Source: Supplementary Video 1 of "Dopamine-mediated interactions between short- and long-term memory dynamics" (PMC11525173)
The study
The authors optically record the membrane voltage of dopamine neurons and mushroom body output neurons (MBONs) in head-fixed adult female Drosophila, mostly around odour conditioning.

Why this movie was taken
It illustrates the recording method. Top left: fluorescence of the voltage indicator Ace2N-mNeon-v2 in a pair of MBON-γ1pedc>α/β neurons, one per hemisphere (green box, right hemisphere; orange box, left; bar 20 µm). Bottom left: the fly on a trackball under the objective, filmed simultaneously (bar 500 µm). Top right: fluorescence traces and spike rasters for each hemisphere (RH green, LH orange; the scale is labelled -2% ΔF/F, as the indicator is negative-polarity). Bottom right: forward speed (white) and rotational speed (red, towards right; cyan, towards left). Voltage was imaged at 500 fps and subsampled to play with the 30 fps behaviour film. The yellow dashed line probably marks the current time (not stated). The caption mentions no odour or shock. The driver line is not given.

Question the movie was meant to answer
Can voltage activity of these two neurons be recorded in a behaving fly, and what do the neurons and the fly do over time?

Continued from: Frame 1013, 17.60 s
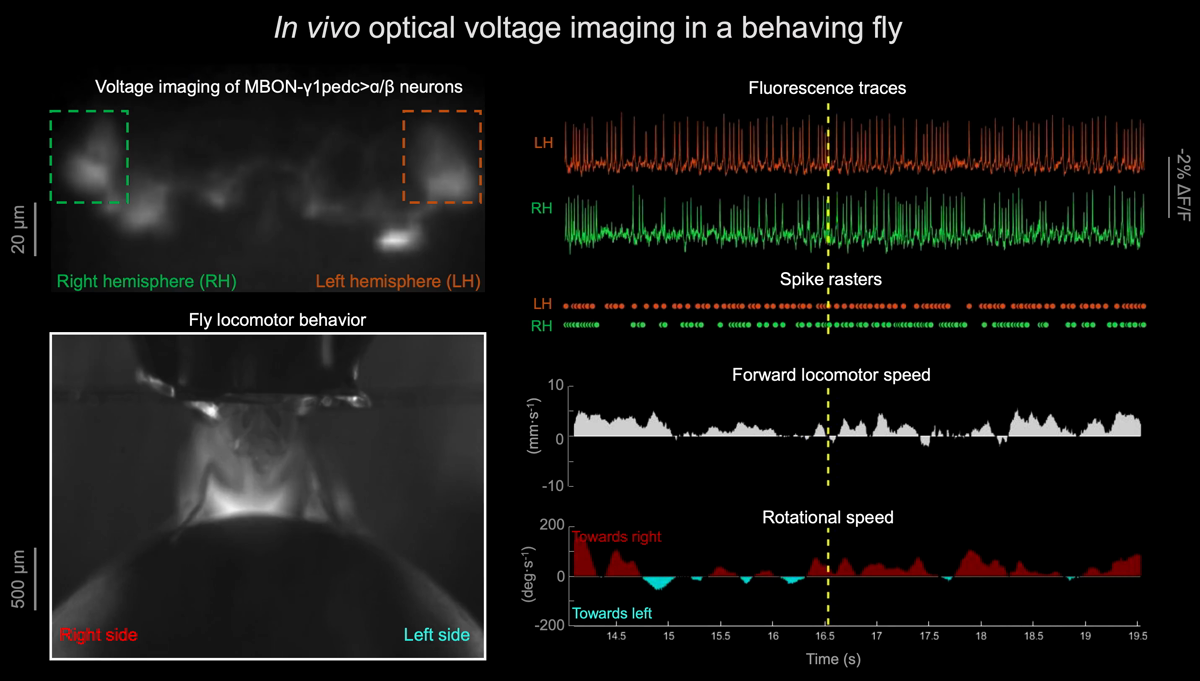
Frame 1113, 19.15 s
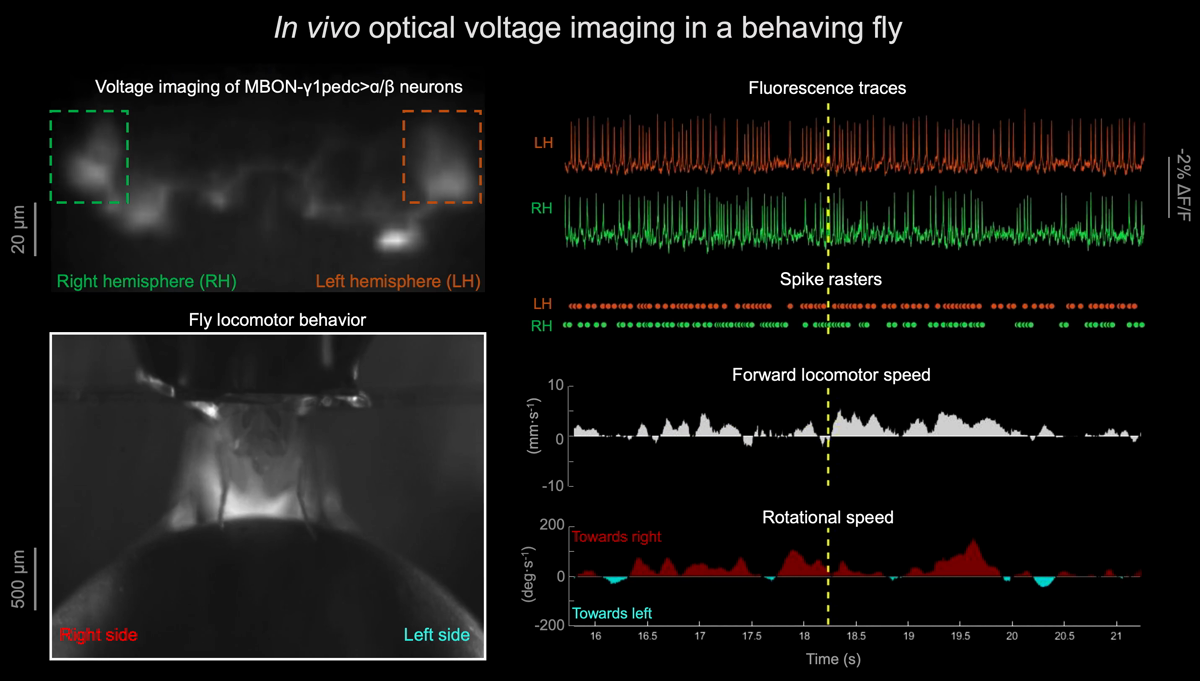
Both MBON-γ1pedc>α/β neurons keep up their dense firing as the fly walks in short stop-start bouts, then pause one after the other rather than together. On the trace clock, they spike through forward bouts peaking near 4–5 mm/s, a brief backward step near 17.45 s and the start of the near-stop that follows. The left neuron then falls silent from about 17.7 to 17.85 s while the right keeps firing. As the left resumes, the right pauses until about 18.0 s, during a right turn peaking near 100°/s.

This staggered order argues against one simultaneous inhibitory signal for these pauses. Hemisphere-specific input, cell-intrinsic recovery after dense firing or delayed crossed inhibition could each explain it, though chance gaps remain possible.

Both neurons also fire through another small backward step near 18.2 s, weakening the earlier link between bilateral pauses and reversal. Reversing does not reliably interrupt their output.

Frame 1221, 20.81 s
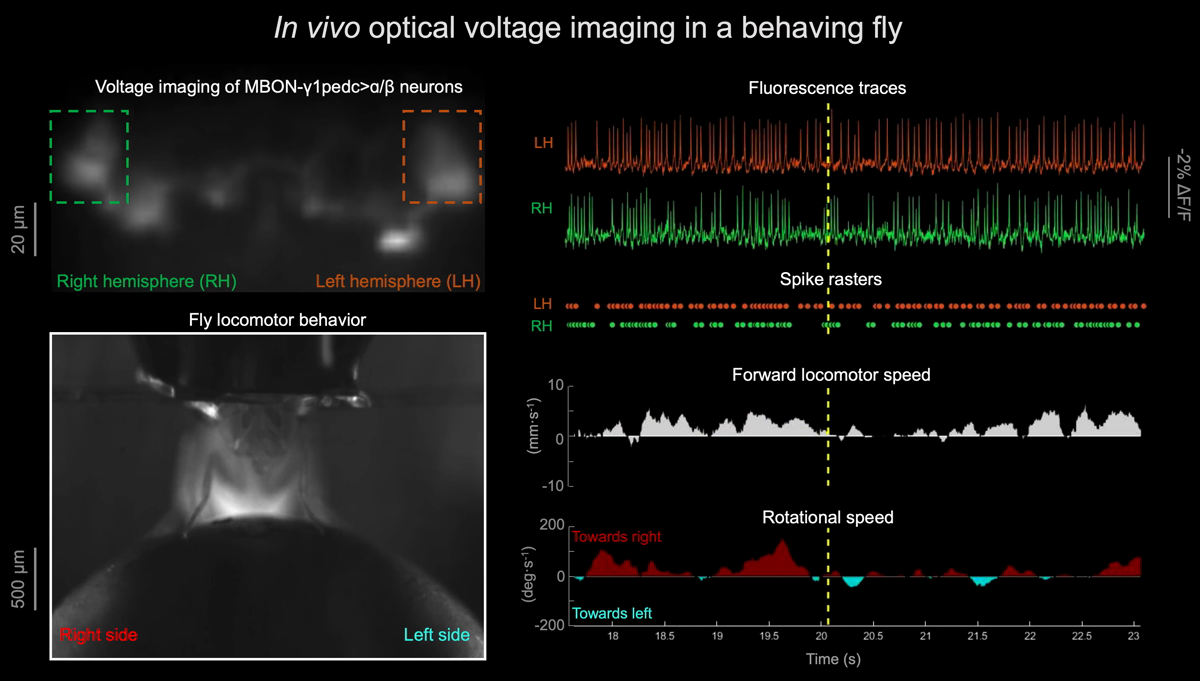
The MBON-γ1pedc>α/β neurons repeat their earlier sequence, stopping almost together after dense firing, with the right again silent for longer. On the trace clock the right neuron fires in small, separated groups from about 18.4 to 19.2 s, although the fly begins this stretch walking at about 4 mm/s. Its spikes become more regular and then crowd together up to about 19.67 s, as a right turn builds to about 140°/s. They stop just after the peak and stay absent for about 0.34 s while turning fades and walking slows, returning near 20.0 s as the fly almost halts.

The left neuron also fires densely during the turn, at about 21 spikes per second. It falls silent within about 30 ms of the right, but only for about 0.15 s, then spaces its spikes out, much as it did after 14.3 s. A common fall in drive or shared inhibition, prolonged on the right by stronger adaptation or afterhyperpolarization, fits this best, though two examples are few. The recurrence modestly revives a link to strong right turns, but earlier large turns lacked a consistent match.

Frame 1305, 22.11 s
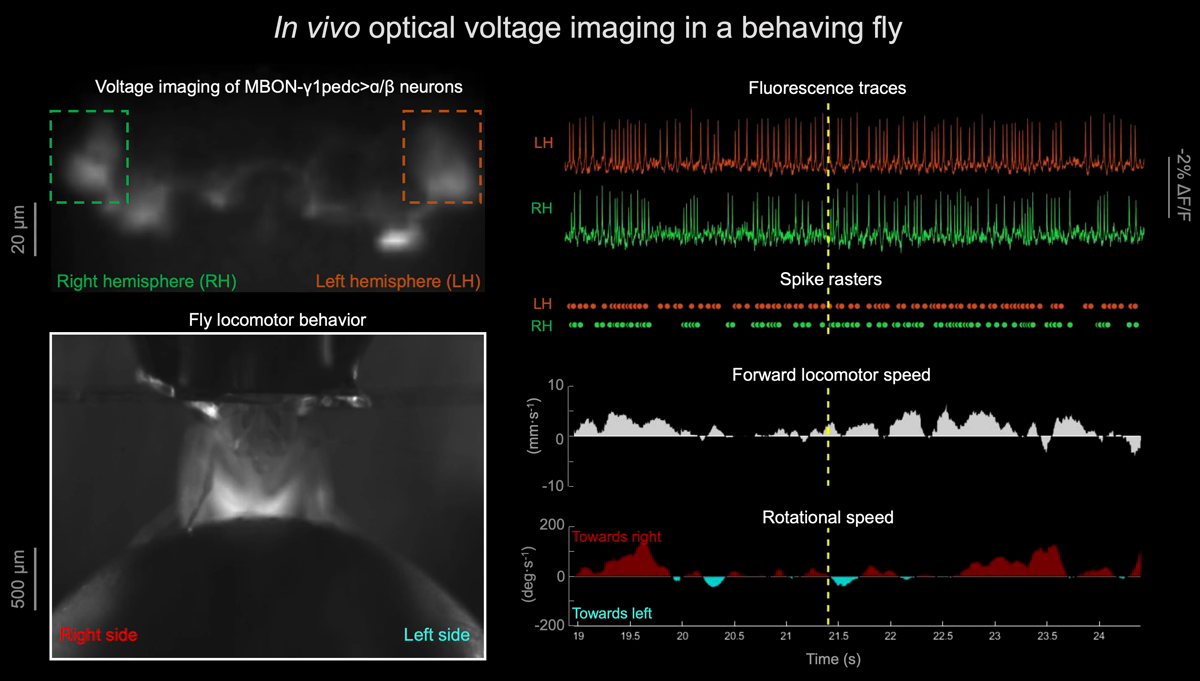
The right MBON-γ1pedc>α/β neuron recovers slowly from its post-run silence and regains frequent firing while the fly is nearly still, so this recovery does not need walking. On the trace clock, a small spike group at 20.0–20.15 s is followed by a gap of about 0.3 s, two or three spikes near 20.45 s and another gap of about 0.2 s. Firing becomes more regular from about 20.7 s, before forward movement of about 1 mm/s begins near 20.9 s. The left neuron is also slower than usual at first, about 12 spikes per second, with one gap of about 0.15 s from 20.35 s that overlaps the end of the right's first gap. It otherwise keeps spiking.

The first right-side gap overlaps a left turn of about 35°/s, but the second occurs with the ball nearly still, so left turning is not needed for it.

As after 14.3 s, sparse firing long outlasts the initial silence. This again favours slow adaptation, or a slow return of Kenyon cell drive, over a brief afterhyperpolarization alone. Because the left neuron is slowed too, part of the lost drive is probably shared.

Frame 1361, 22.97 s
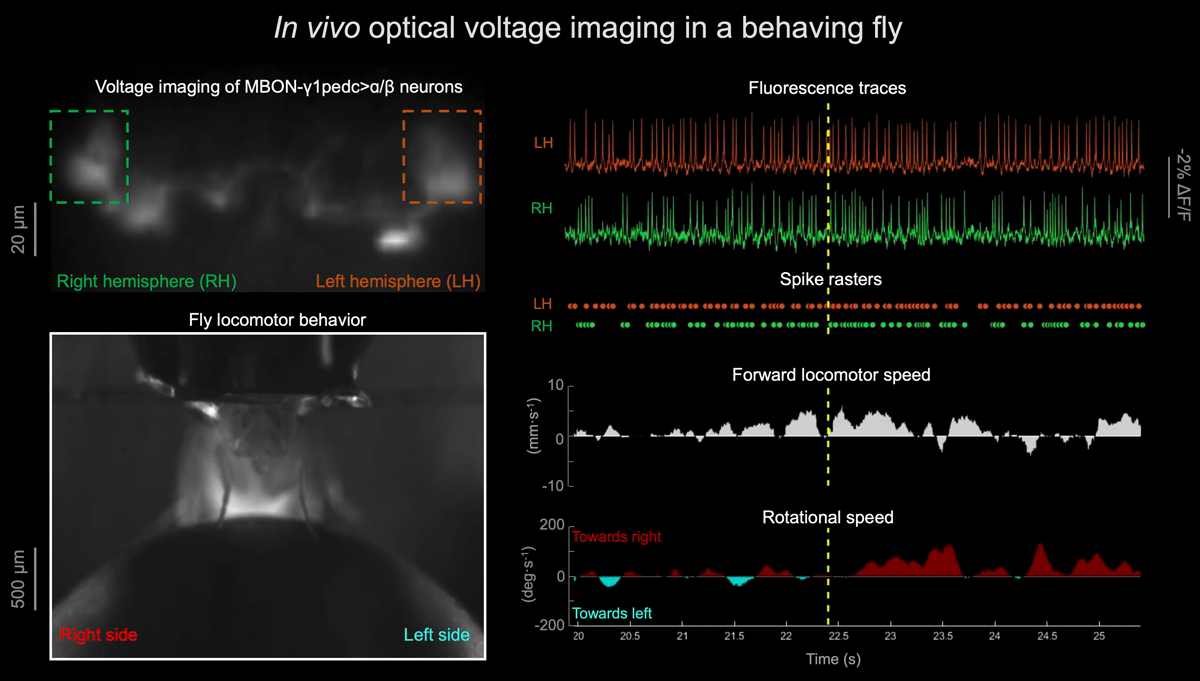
Both MBON-γ1pedc>α/β neurons sustain frequent firing as the fly moves from near-rest into stop-start walking, so the right neuron's recovery now holds across several motor states. From about 21.4 to 22.4 s on the trace clock, the fly walks at 2–3 mm/s, pauses briefly near 21.95 s, reaches roughly 5 mm/s, then almost stops again near 22.35 s. Neither neuron falls silent for long at either stop, the right missing only about 0.14 s at the second, and the faster bout brings no clear burst. The right neuron also fires closely through a left turn of about 35°/s near 21.5 s, showing that turning left does not by itself suppress it.

Averaged over this second, both neurons fire at about 16–17 spikes per second, close to their overall means, although speed swings between zero and 5 mm/s. Steady Kenyon cell drive, intrinsic excitability or both probably hold this output up, with stepping adding little that these traces can resolve.

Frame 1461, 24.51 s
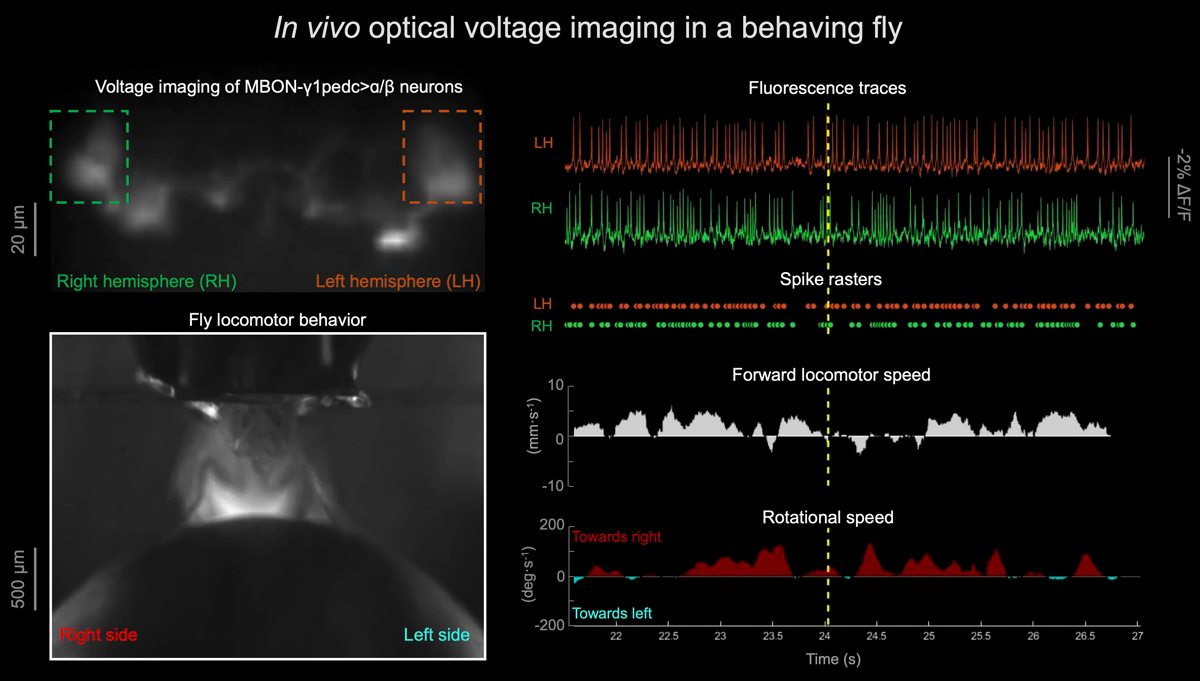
Both MBON-γ1pedc>α/β neurons pass into a partly shared pause as a sustained right turn ends. On the trace clock, the right neuron fires very densely, near 29 spikes per second, from about 22.4 to 22.75 s, before the turn begins in earnest. It then thins to about 12 per second while the fly turns right ever faster, so its rate does not track turning speed. The left neuron instead holds about 20 per second through most of the turn. Forward speed swings between near zero and about 5 mm/s.

The left neuron is silent from about 23.6 to 23.8 s and the right from about 23.67 to 23.94 s. The gaps overlap, begin as the turn falls from its peak of about 125°/s and outlast it. The fly is then walking forward at 3–4 mm/s; both neurons had spiked around a backward step near 23.5 s.

A common fall in Kenyon cell drive or shared inhibition could explain the overlap, and again the right neuron returns later. Since the left neuron's gap also follows dense firing, a run followed by a pause may not be a right-side peculiarity. The right neuron resumes with a short cluster as the fly nearly stops.

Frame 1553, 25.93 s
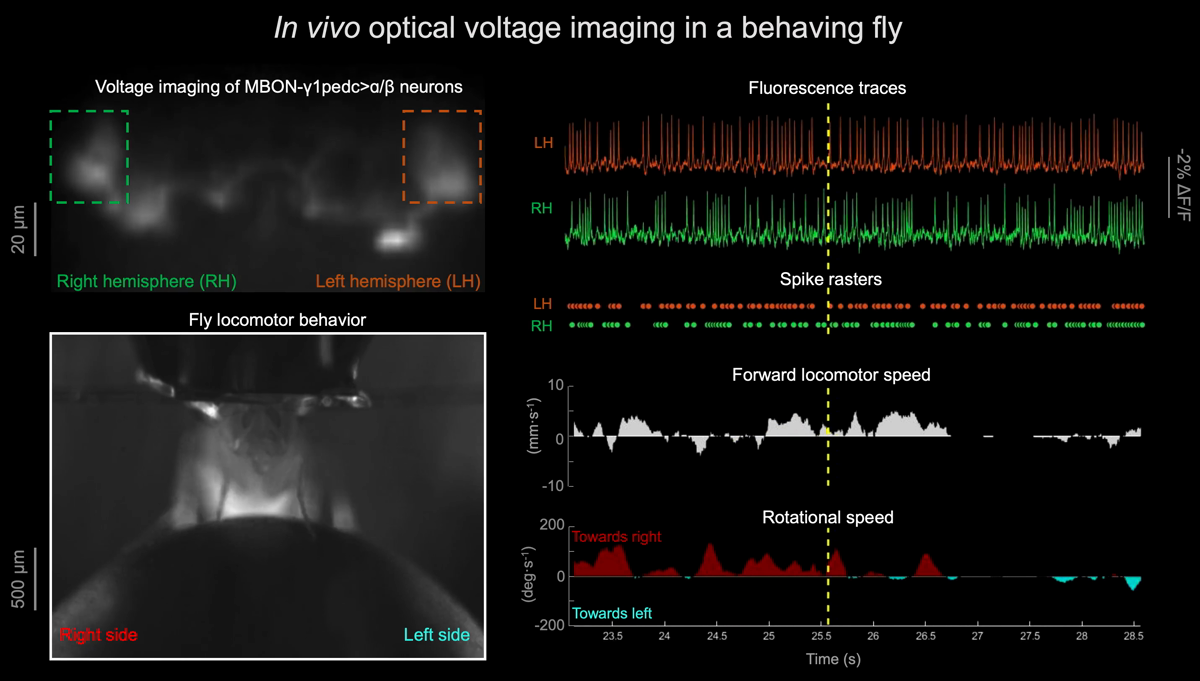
Each MBON-γ1pedc>α/β neuron goes through its own dense-then-sparse phase, offset from its partner, while the fly changes from small backward steps to forward walking. On the trace clock, the right neuron is mostly quiet from about 24.05 s, fires two spikes near 24.25 s, then spikes closely from roughly 24.4 to 24.6 s. That run starts around the peak of a right turn of about 130°/s and outlasts most of it. A gap of only about 0.15 s and scattered spikes follow.

The left neuron instead fires most closely from about 24.7 to 25.4 s, through a second backward step near 24.9 s and a forward bout reaching 4–5 mm/s. It then pauses for about 0.15 s as the fly slows, while the right still spikes.

A run followed by a pause on the left alone supports my suggestion that this pattern is not a right-side peculiarity. Adaptation within each cell could produce it, as could separate changes in Kenyon cell drive, though such short gaps may be chance. Stepping direction again fails to set firing.

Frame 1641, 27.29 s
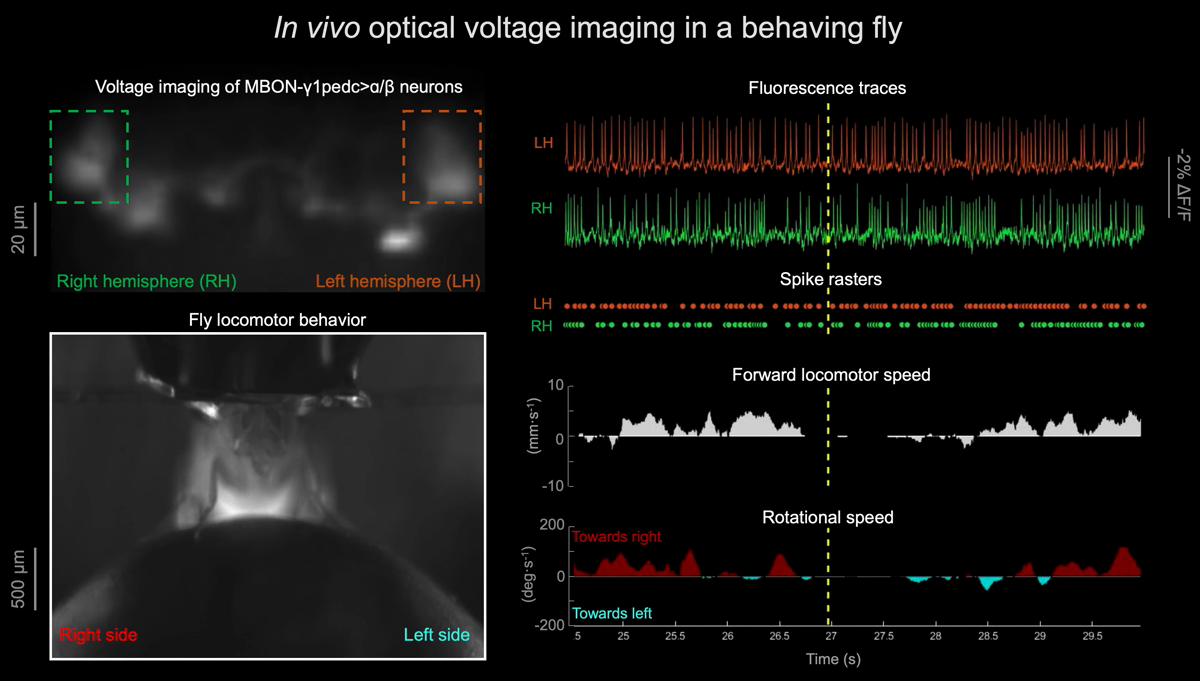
The MBON-γ1pedc>α/β neurons again stop almost together during a walking bout, and the right again stays silent longer, this time after a dense run that precedes the right turn. On the trace clock the right neuron's spikes crowd together from about 26.0 to 26.37 s, as the fly walks forward at 4–5 mm/s with almost no turning. They then stop for about 0.2 s, while the fly slows and a right turn builds to its peak of about 90°/s. Similar runs earlier coincided with strong right turns, so this reversed timing weakens the link I revived near 19.5 s.

The left neuron, firing at about 19 spikes per second but without so tight a run, pauses from about 26.33 to 26.48 s and resumes first. As near 14.3 and 19.65 s, a shared drop in drive or shared inhibition could start the pause, with adaptation or weaker drive delaying the right neuron's return.

The fly halts near 26.75 s. The right neuron fires only scattered spikes around the halt, but its thinning began while the fly was still walking, so stopping did not start it.

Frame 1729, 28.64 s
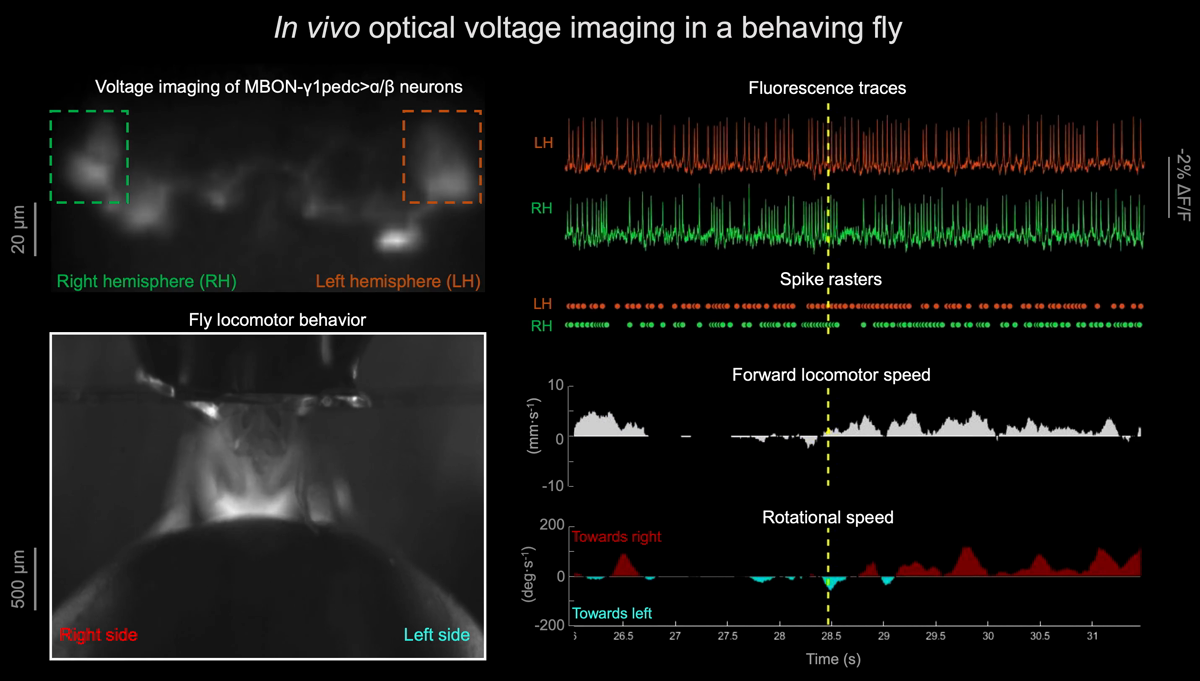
Both MBON-γ1pedc>α/β neurons raise their firing as the fly passes from a halt, through small adjustments, back into walking, and the increase begins before sustained forward movement. On the trace clock the ball is almost still until about 27.6 s, and the film shows a similar spell of full immobility, about 0.3 s earlier than the traces. The right neuron averages only about 10 spikes per second until about 27.4 s, forms small groups, then fires densely, near 24 per second, from about 27.8 s. The left neuron spikes through the halt at about 14 per second. It pauses from about 28.15 to 28.3 s, as a backward step of about 2 mm/s begins, then enters a nearly continuous run. The right neuron fires densely through that step, and forward walking starts only near 28.4 s as a left turn reaches about 50°/s.

Forward speed therefore cannot drive the rise. Small body movements do accompany it, so arousal or sensory input from the legs could contribute, as could partly shared Kenyon cell drive or fading adaptation. The right neuron may respond earlier by chance or through its own input.

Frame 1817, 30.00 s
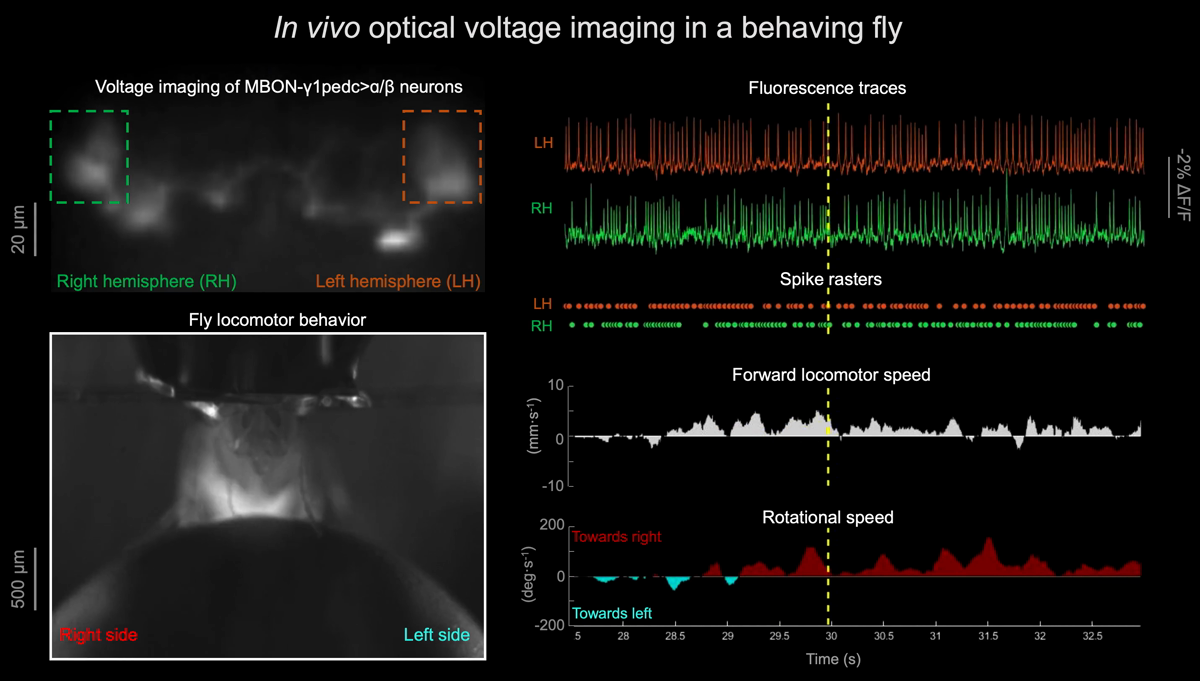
The two MBON-γ1pedc>α/β neurons trade firing states as the fly strings together short forward bouts, so their rates can shift in opposite directions during continued walking. On the trace clock, the right neuron is silent from about 28.55 to 28.8 s, as forward speed rises and a left turn ends, while the left neuron spikes almost continuously. The right then resumes and fires densely until about 29.6 s. The left thins to wider-spaced spikes from about 29.25 s, near the peak of a 4–5 mm/s bout.

This time the right neuron's dense run loosens into spaced spikes without a clear silence, so dense firing does not always trigger a pause. That weakens adaptation or afterhyperpolarization as a sufficient explanation and leaves more room for independently varying Kenyon cell drive or inhibition; crossed inhibition is possible but untested.

A right turn peaking near 120°/s at about 29.8 s brings neither a marked run nor a lasting gap, another mismatch with turning. The brief stop near 29.0 s does not interrupt the left neuron's run.

